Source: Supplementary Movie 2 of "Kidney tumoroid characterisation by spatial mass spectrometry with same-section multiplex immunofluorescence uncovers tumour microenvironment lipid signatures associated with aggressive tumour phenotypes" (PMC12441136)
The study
The authors digest resected human clear cell renal cell carcinoma into single cells, culture them in stirred spinner flasks as 3D multicellular tumoroids for up to 21 days, and characterise these by histology, multiplex immunofluorescence, mass spectrometry imaging and live-cell imaging.

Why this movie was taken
It belongs to the live imaging of cell populations, done on freshly digested single-cell suspensions and on 21-day-old tumoroids. The caption gives only the movie number; the frames, with one large dark mass, fit a 21-day tumoroid moved to an ultra-low attachment plate. The patient case is not stated. Single panel: brightfield (grey) overlaid with CD45 antibody coupled to a 488 dye (green, marks immune cells) and annexin V 647 (red, marks apoptotic cells). No drug treatment is mentioned. Imaged on a widefield microscope at 37 °C and 5% CO2. Frame interval and total duration are not given, and no clock is printed. Scale bar 100 µm.

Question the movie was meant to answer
Are CD45-labelled and annexin V-labelled cells present in the tumoroid, where are they, and how do they behave over time?

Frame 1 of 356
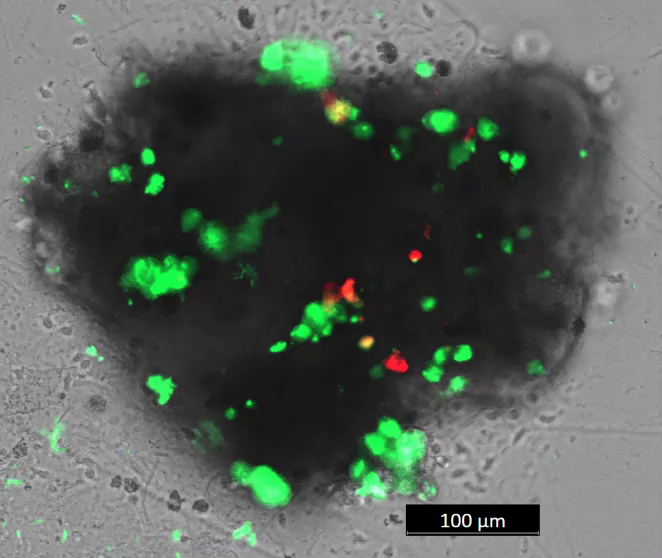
The tumoroid is a dense rebuilt piece of clear cell renal carcinoma, roughly 430 µm across and thick enough to block transmitted light. In such cultures tumour cells can persist with stromal and immune cells from the resected kidney. CD45, a phosphatase on the surface of nearly all leukocytes, identifies the immune cells but does not separate T cells from macrophages. Annexin V binds phosphatidylserine, which healthy cells keep on the inner membrane leaflet and apoptotic cells expose; it also enters cells whose membranes have ruptured. The movie asks where these two populations sit and whether they move, touch or die.

At the start, CD45-labelled cells are already abundant, as single bodies about 10–20 µm wide and as clusters, several at the tumoroid's margin. One finely branched CD45-labelled shape could be a macrophage or dendritic cell, though shape alone cannot settle it. Annexin V marks far fewer cells, mostly near the middle and beside CD45 clusters. Where both signals coincide, a leukocyte may be dying, a phagocyte may hold a dying cell, or two cells may overlap in depth. Antibody and light probably reach the core poorly, so unlabelled regions need not lack immune or dying cells. Around the mass lie scattered cells and small CD45-labelled fragments.

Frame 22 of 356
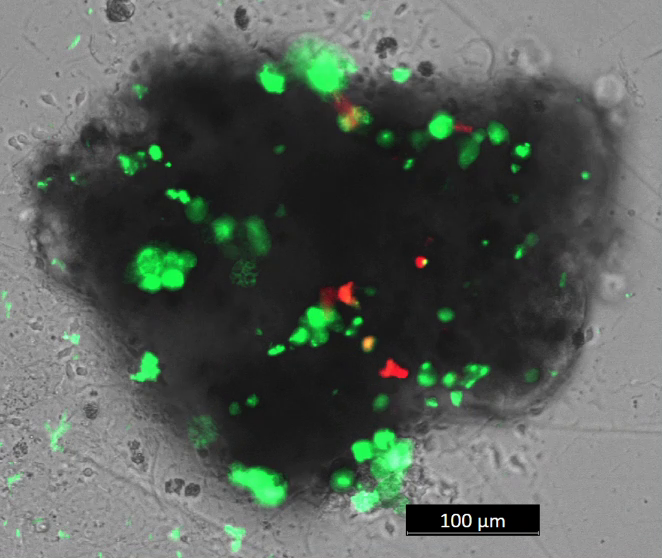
Leukocytes in the tumoroid are alive enough to move and remodel. Nothing changes until one abrupt step at the end of this interval, so the movie probably holds each acquired timepoint over many frames, and no speed can be read from it. The whole mass also turns slightly, so only changes relative to neighbours count. Near the left margin, one CD45-labelled cell leaves its two companions by roughly 15 µm and stretches toward a dimmer CD45 cell. A cell with a long tail becomes a compact oval, perhaps by retracting its rear, although a focus shift could contribute. The clusters at the top and bottom edges loosen, each with one cell now apart, as expected if their cells adhere weakly and crawl.

The branched CD45 shape has become a lacy disc, which fits membrane folds reorganising on a spread cell. Annexin V-labelled bodies largely keep their places, changing mainly in outline, with no clear rise in number, so there is no sign yet of a wave of apoptosis.

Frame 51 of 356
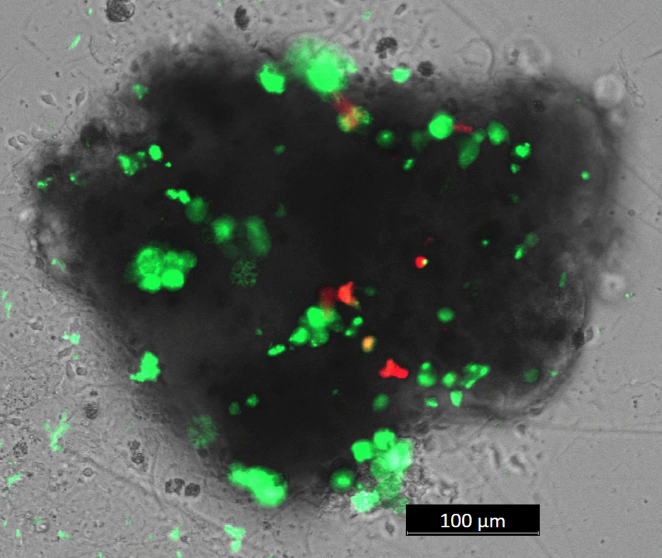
The tumoroid shows no new biology here: every CD45-labelled leukocyte and every annexin V-labelled body keeps its place, outline and brightness, including the lacy disc and the small double-labelled body near the centre. Living leukocytes at 37 °C normally ruffle and change shape even when they stay put, so such complete stillness, shared by the loose cells around the mass, supports the earlier guess that one acquired timepoint is being held over many frames. It should not be read as leukocytes arresting or as apoptosis pausing, and the interval says nothing about how long the double-labelled cells persist.

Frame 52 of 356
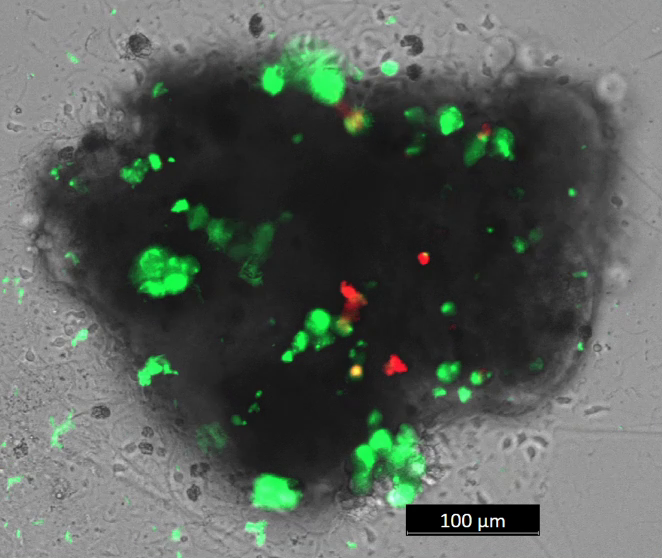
Leukocytes have moved and reshaped in one step after the held stretch, and some annexin V-labelled bodies change place with them. Near the centre, the small double-labelled body lies roughly 25 µm nearer the lower edge, if it is the same one, and two small CD45-labelled bodies shift the same way while the annexin V-labelled mass nearby hardly moves. A motile phagocyte carrying a dying cell would explain this, as would local tissue slippage.

Beside the central CD45 cluster, the dimmer annexin V signal moves to its other side and now overlaps a CD45-labelled cell. Near the upper right edge, annexin V signal sits between two leukocytes rather than beside a third. These contacts fit clearance of dying cells, but depth overlap remains possible and no engulfment is visible.

The bottom clusters rearrange: one contracts into a block, and the previously separate cell is now indistinct or has rejoined its group. Their loosening was therefore not steady dispersal. Annexin V-labelled bodies remain few, so apoptosis still looks sparse.

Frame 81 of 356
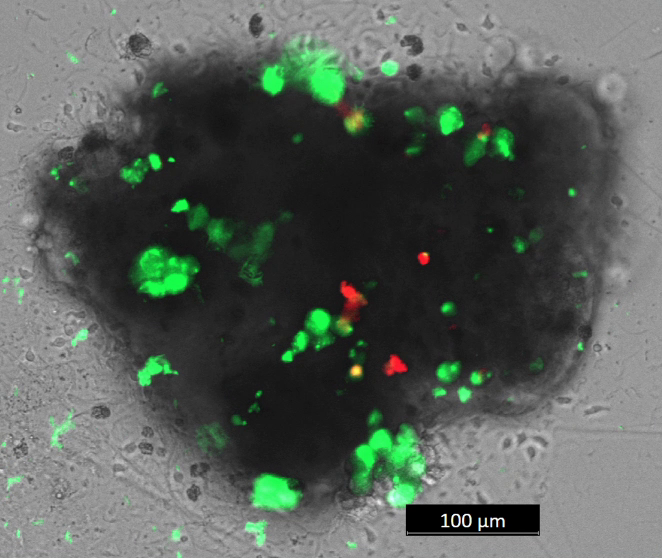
The tumoroid shows no new biology over this stretch: every CD45-labelled leukocyte and annexin V-labelled body keeps its position, outline and brightness, as do the loose cells around the mass. This is almost certainly the same acquired timepoint held on screen. The earlier changes came about 30 frames apart, so the movie probably contains only about a dozen real timepoints. The leukocytes probably keep crawling and reshaping between acquisitions, and each step shows only their net displacement.

The sampling also limits the reading of the double-labelled bodies and of the leukocytes touching annexin V signal near the centre and upper edge. Their unchanged overlap here is no evidence of stable contact, slow engulfment or stalled clearance. Only contacts that survive the next step could suggest lasting attachment or uptake, and the unchanged annexin V count adds nothing about the rate of apoptosis.

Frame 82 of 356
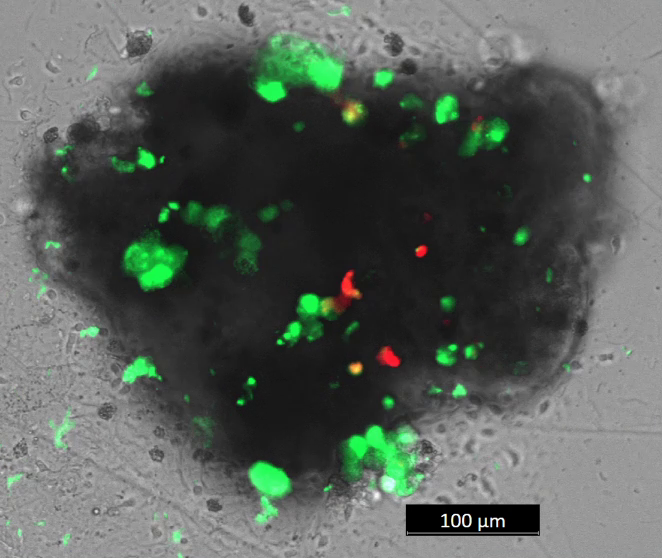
Leukocytes keep crawling and regrouping, and some contacts with annexin V-labelled material have now survived an acquisition step, again about 30 frames after the last. In the central CD45 cluster, the double-labelled body still touches the dim end of the annexin V-labelled mass and now presses against the brightest leukocyte. The annexin V signal near the upper right edge also stays beside its two leukocytes, which have closed together. Lasting attachment or early uptake is therefore more plausible than brief passing contact, but depth overlap remains possible and no engulfment is visible.

The smaller double-labelled body stays near its annexin V-labelled neighbour, while the small CD45-labelled bodies above it are replaced by one elongated body farther away. This weakens the idea that they move as a unit. At the bottom edge, the blocky cluster rounds into a smooth oval, probably by contraction or tighter adhesion, and CD45-labelled material outside now reaches it. Next to it, a cell appears to leave its cluster. Annexin V-labelled bodies remain few.

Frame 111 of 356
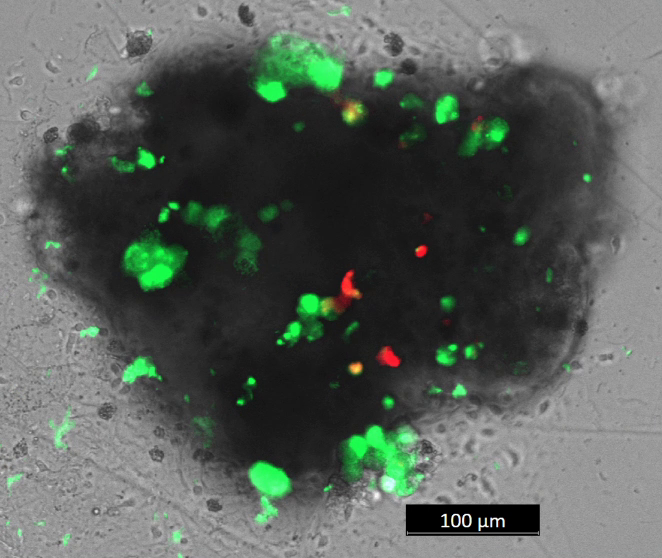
The tumoroid shows no new biology over this stretch: every CD45-labelled leukocyte and annexin V-labelled body keeps its position, outline and brightness, as expected if one acquired timepoint is again held for about 30 frames. The central leukocytes' continued contact with annexin V-labelled material therefore adds no evidence for attachment or uptake beyond the one acquisition step it has already survived.

The still view does show how differently the two signals combine. Below the large cluster at the top edge, a rounded body carries patchy CD45 signal within annexin V signal, and a faint annexin V-labelled extension points toward the cluster. A dying leukocyte whose membrane is breaking up could look like this, as could a phagocyte holding apoptotic debris; signal from different depths could also overlap here. Only its behaviour at later acquisitions, such as fragmentation or joint movement of both signals, could help separate these readings.

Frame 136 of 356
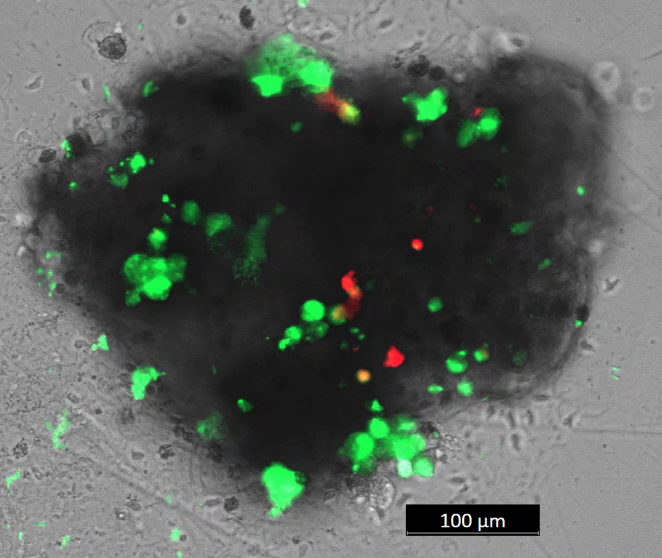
Leukocytes have rearranged in one more acquisition step, and contacts with annexin V-labelled material persist. A bright, compact leukocyte now lies just above the left cluster; it is probably the cell that left its companions near the left margin early in the movie, which would put it about 40 µm from its starting place and suggests that the cluster can recruit cells from the margin.

The dim central double-labelled body stays joined to the annexin V-labelled mass while separating slightly from the brightest leukocyte. CD45 signal around its annexin V-labelled interior fits a phagocyte holding debris, but also a dying leukocyte.

Below the top cluster, the faint extension becomes a bright annexin V-labelled bridge, with CD45 concentrated at its far end. A similar bridge was already there at the start and had dimmed, so this is a return rather than a first pulling apart; a dying cell changing shape, or a shift of focus, could do this.

The lacy CD45 disc now continues into a long streak, probably two cells overlapping or one elongating. The bottom oval becomes angular and appears to incorporate the CD45-labelled material outside it. Annexin V-labelled bodies remain few.

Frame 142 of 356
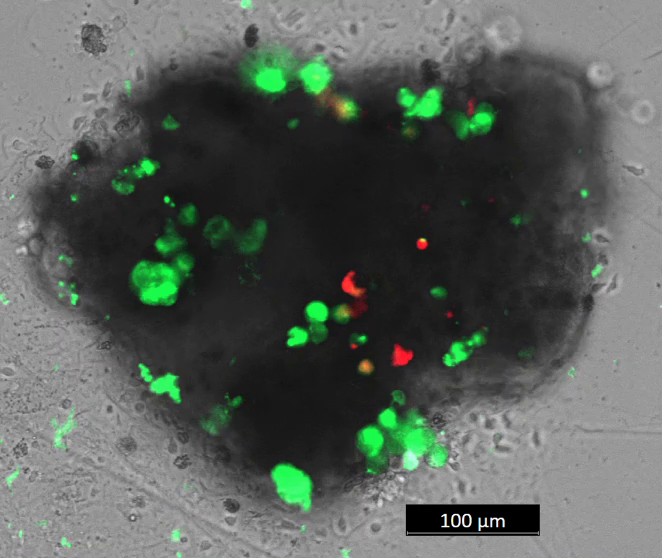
Leukocytes continue to regroup, while annexin V-labelled material keeps its main contacts through another acquisition step about 30 frames after the last. The central double-labelled body remains joined to the dim end of the annexin V-labelled mass, whose brighter end is now a crescent. A dying cell pressed or wrapped around an unlabelled neighbour could take this shape, but so could a collapsing one. Below it, a small annexin V spot brightens beside a CD45-labelled body, perhaps as more phosphatidylserine is exposed or focus shifts.

At the top edge, the cluster separates into two bodies; the annexin V bridge dims and shortens but still links one to the double-labelled cell, which argues against progressive pulling apart.

The long CD45 streak rounds up beside another leukocyte, while the lacy disc stays behind in its old place, fainter. That favours two overlapping cells over one that had elongated: a stationary, thinly spread cell and a more mobile neighbour. Three leukocytes near the lower right edge gather into a chain, and the left cluster compacts. Larger annexin V-labelled bodies remain few.

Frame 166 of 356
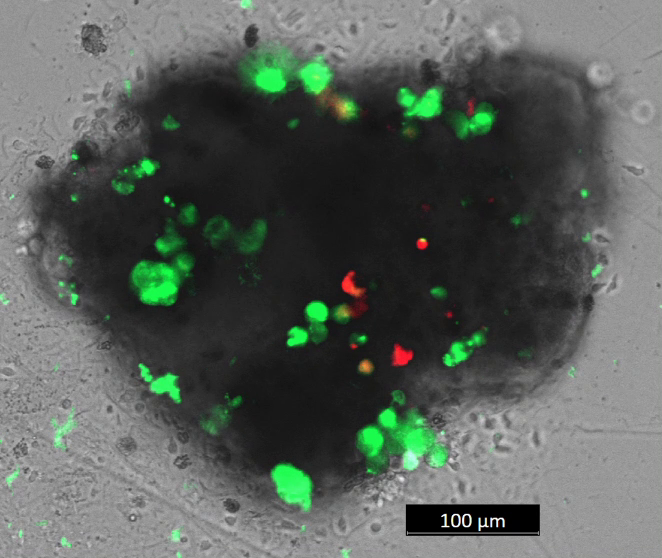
The tumoroid shows no new biology over this stretch: every CD45-labelled leukocyte and annexin V-labelled body keeps its place and outline, as expected while one acquired timepoint is held. The chain of leukocytes near the lower right edge, the separated pair at the top and the crescent of annexin V signal have therefore not yet been tested for stability.

The still view does show a second pattern of double labelling. Right of centre, a compact, round annexin V-labelled body about 8 µm wide carries CD45 signal only as a small cap on one side, whereas the body below the central cluster shows both signals through most of its area. The capped body could be a shrunken dying leukocyte whose remaining CD45 has gathered at one pole, or a dead cell of another type with a leukocyte fragment attached. The evenly mixed one fits a dying leukocyte or a phagocyte holding debris, and depth overlap could produce either.

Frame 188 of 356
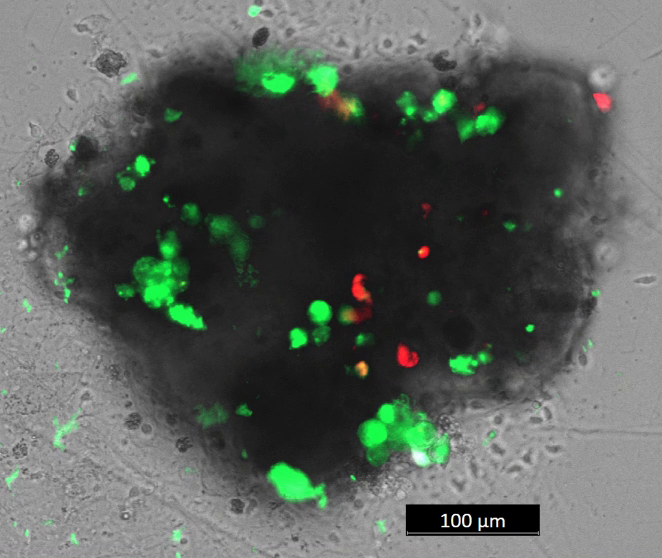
A new annexin V-labelled body, about 12 µm wide, appears at the tumoroid's upper right margin in a single acquisition step, the clearest addition to the apoptotic population so far. It lacks visible CD45, so it could be a tumour or stromal cell newly exposing phosphatidylserine, a leukocyte that has lost CD45, or an already dead cell that drifted in. One event does not make a wave.

Leukocytes keep travelling. The bright irregular cell at the lower left margin is gone, and an elongated one now lies beside the left cluster; if it is the same cell, it moved roughly 50 µm, though it could instead have emerged from the cluster. The chain near the lower right edge compacts into a block with a cell beside it, so it was transient.

Contacts with dying material last longer: the annexin V bridge and its pair persist, and the central double-labelled body stays joined although the crescent lengthens. The lower double-labelled body becomes narrower, with weak CD45 signal beside it, but it covers the same area as before. It has turned or deformed and shows no shrinkage.

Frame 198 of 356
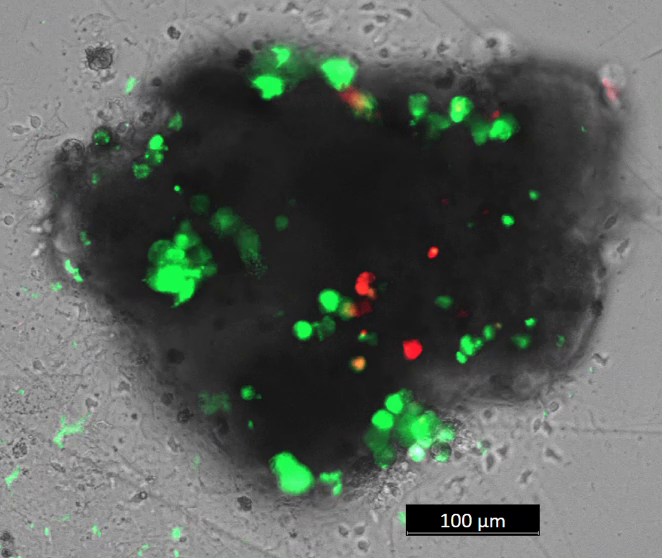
Leukocytes at the left cluster draw together: the elongated cell lying beside it is no longer separate, and the cluster's lower part is now a larger, brighter CD45-labelled mass with pointed projections. That cell has probably crawled in and spread over its neighbours, which fits motile cells that join and leave clusters, though its identity is not certain. Leukocytes elsewhere separate: the block near the lower right edge breaks into smaller bodies, and CD45-labelled material detaches from the bottom cluster.

The new annexin V-labelled body at the upper right margin becomes a weaker streak overlapping a pale, rounded body. A dying cell swelling or blebbing could produce this, as could drift, rotation or a focus change.

Central contacts and the annexin V bridge persist, but the crescent rounds up again, so its lengthening was reversible. The lower double-labelled body is compact again at an unchanged area, still carrying both signals, so it remains one intact object about 10 µm wide. Larger annexin V-labelled bodies remain few.

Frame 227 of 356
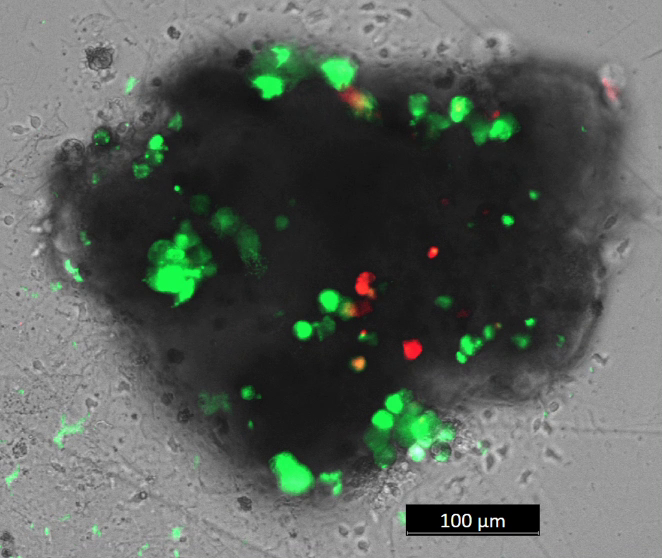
The tumoroid shows no new biology over this stretch: leukocytes, annexin V-labelled bodies and loose cells around the mass all keep their place and outline, as expected while one acquired timepoint is held. The enlarged left cluster, the rounded annexin V crescent and the weak annexin V streak at the upper right margin have therefore not yet been tested for stability.

The still view does show a dim, elongated CD45-labelled cell between the left cluster and the centre, whose lower end merges with fine CD45 speckles and strands. These lie where the branched shape and lacy disc have been since the start, so they are probably that same stationary structure with the dim cell overlapping it, and not debris the dim cell has just shed. A leukocyte spread thinly, with CD45 showing along membrane folds and fine processes, would look like this; a patch of shed membrane that stays put is also possible. No annexin V signal is visible there, which makes a breaking-up dying cell less likely without excluding poor dye access.

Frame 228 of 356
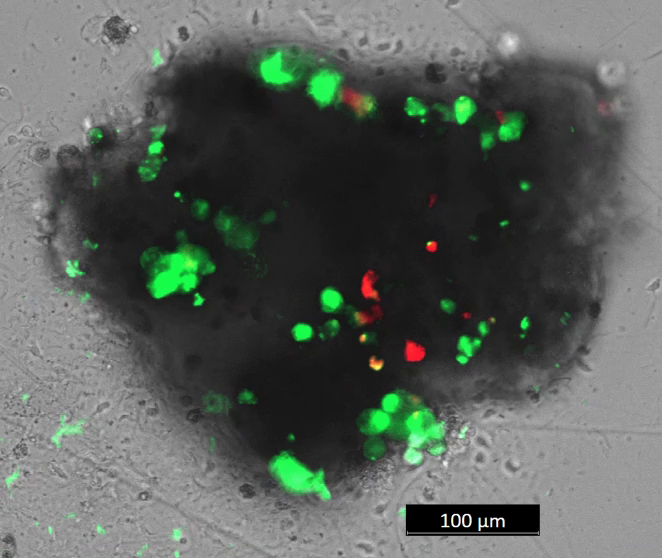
The dim leukocyte between the left cluster and the centre separates from the lacy CD45 structure it had overlapped. Its body shifts toward its CD45-labelled neighbour and now merges with it in outline, while the speckled strands stay in their long-held place and dim. This supports a mobile cell passing over a separate, stationary one, and still no annexin V appears there. The left cluster compacts and its lower projection is replaced by a small separate CD45-labelled piece, possibly pinched off. At the bottom edge, the detached material rejoins its cluster as a pointed extension.

The annexin V bridge at the top and the central contacts survive again, and the crescent lengthens once more. The lower double-labelled body moves roughly 12 µm toward the large annexin V-labelled cell and becomes irregular, its two signals shifting together, as in a carried or dying cell. The upper right annexin V streak fades to a spot about 25 µm from the larger pale rounded body, weakening my swelling or blebbing reading.

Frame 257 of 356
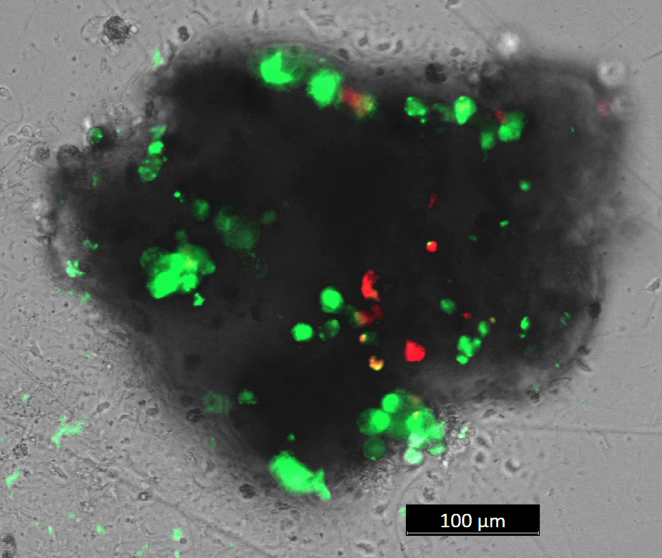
The tumoroid shows no new biology here: every CD45-labelled leukocyte and annexin V-labelled body keeps its place and outline, as expected while one acquired timepoint is held. The dim lacy structure, the lengthened crescent and the shifted lower double-labelled body are therefore untested since the last step.

The still view does help with the small capped body right of centre. It remains round, about 9 µm wide, and carries a CD45 spot at its edge, as it has at every acquisition so far, but the spot has faced a different way nearly every time. Chance overlap with a crawling leukocyte would probably have broken up by now, so the CD45 is more likely attached to a body that turns between acquisitions. A shrunken, dead leukocyte with CD45 gathered at one pole fits well, as does a dead cell of another type with an adherent leukocyte fragment; a small fragment moving around its surface is also possible. Its persistence at a steady size also suggests that no phagocyte has broken it down so far.

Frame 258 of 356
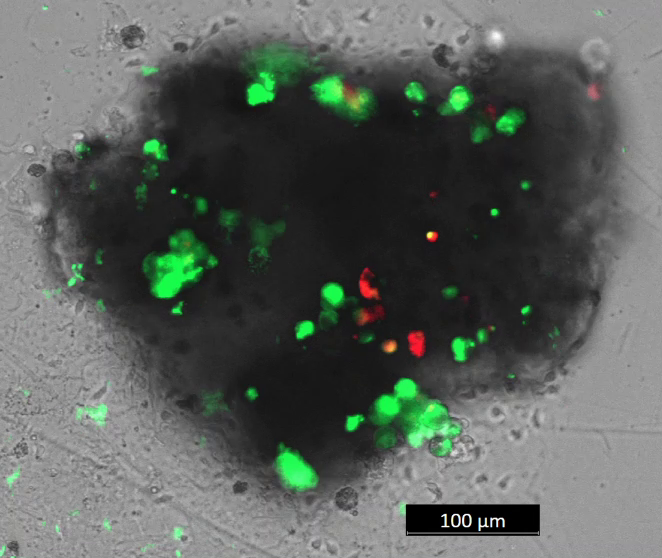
A leukocyte outside the mass begins to move, and others rearrange around dying material. On the plate near the lower left margin, a spread, branched CD45-labelled cell that had kept its place since the start draws in its processes and shifts roughly 25 µm toward the tumoroid. It is a living cell, so not all the CD45-labelled material around the mass is debris.

At the top edge, the annexin V bridge shortens and CD45 signal surrounds much of it, joining the neighbouring leukocyte and the double-labelled cell into one outline. A phagocyte spreading over dying material could do this, but so could a dying leukocyte rounding up or overlap in depth. Next to them, a compact leukocyte stands apart from a diffuse CD45 haze, probably a second cell out of focus.

The lower double-labelled body rounds up and moves roughly 10 µm nearer the large annexin V-labelled cell, its signals still together. The capped body keeps its CD45 spot, now brighter, supporting real attachment.

Between the left cluster and the centre, the lacy structure brightens into a ring about 17 µm wide in its old place, with dim CD45-labelled material again just above. A lasting cell with CD45 along its folds explains this better than shed fragments. Larger annexin V-labelled bodies remain few.

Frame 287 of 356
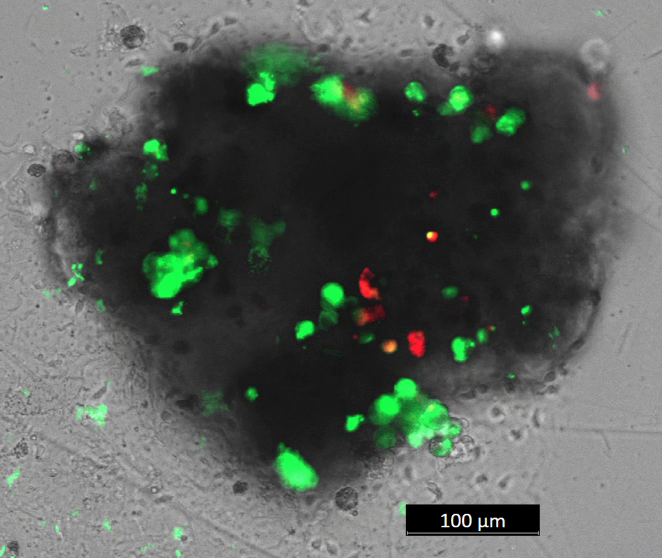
The tumoroid shows no new biology over this stretch: every CD45-labelled leukocyte and annexin V-labelled body keeps its place and outline, as expected while one acquired timepoint is held. The CD45 signal around the annexin V bridge, the brightened lacy ring and the rounded lower double-labelled body therefore remain untested since the last step.

The still view does show that the lower right edge cluster is probably not made only of leukocytes. At its outer side, where the tissue is thin enough for cell outlines to be seen, one rounded cell carries CD45 over only part of its area, and its neighbours carry little or none. Antibody should reach this exposed margin more easily than the core, so missing CD45 means more here: these neighbours may be tumour or stromal cells in contact with leukocytes. They also lack clear annexin V signal, so they show no evidence of dying, although contact alone does not establish an interaction.

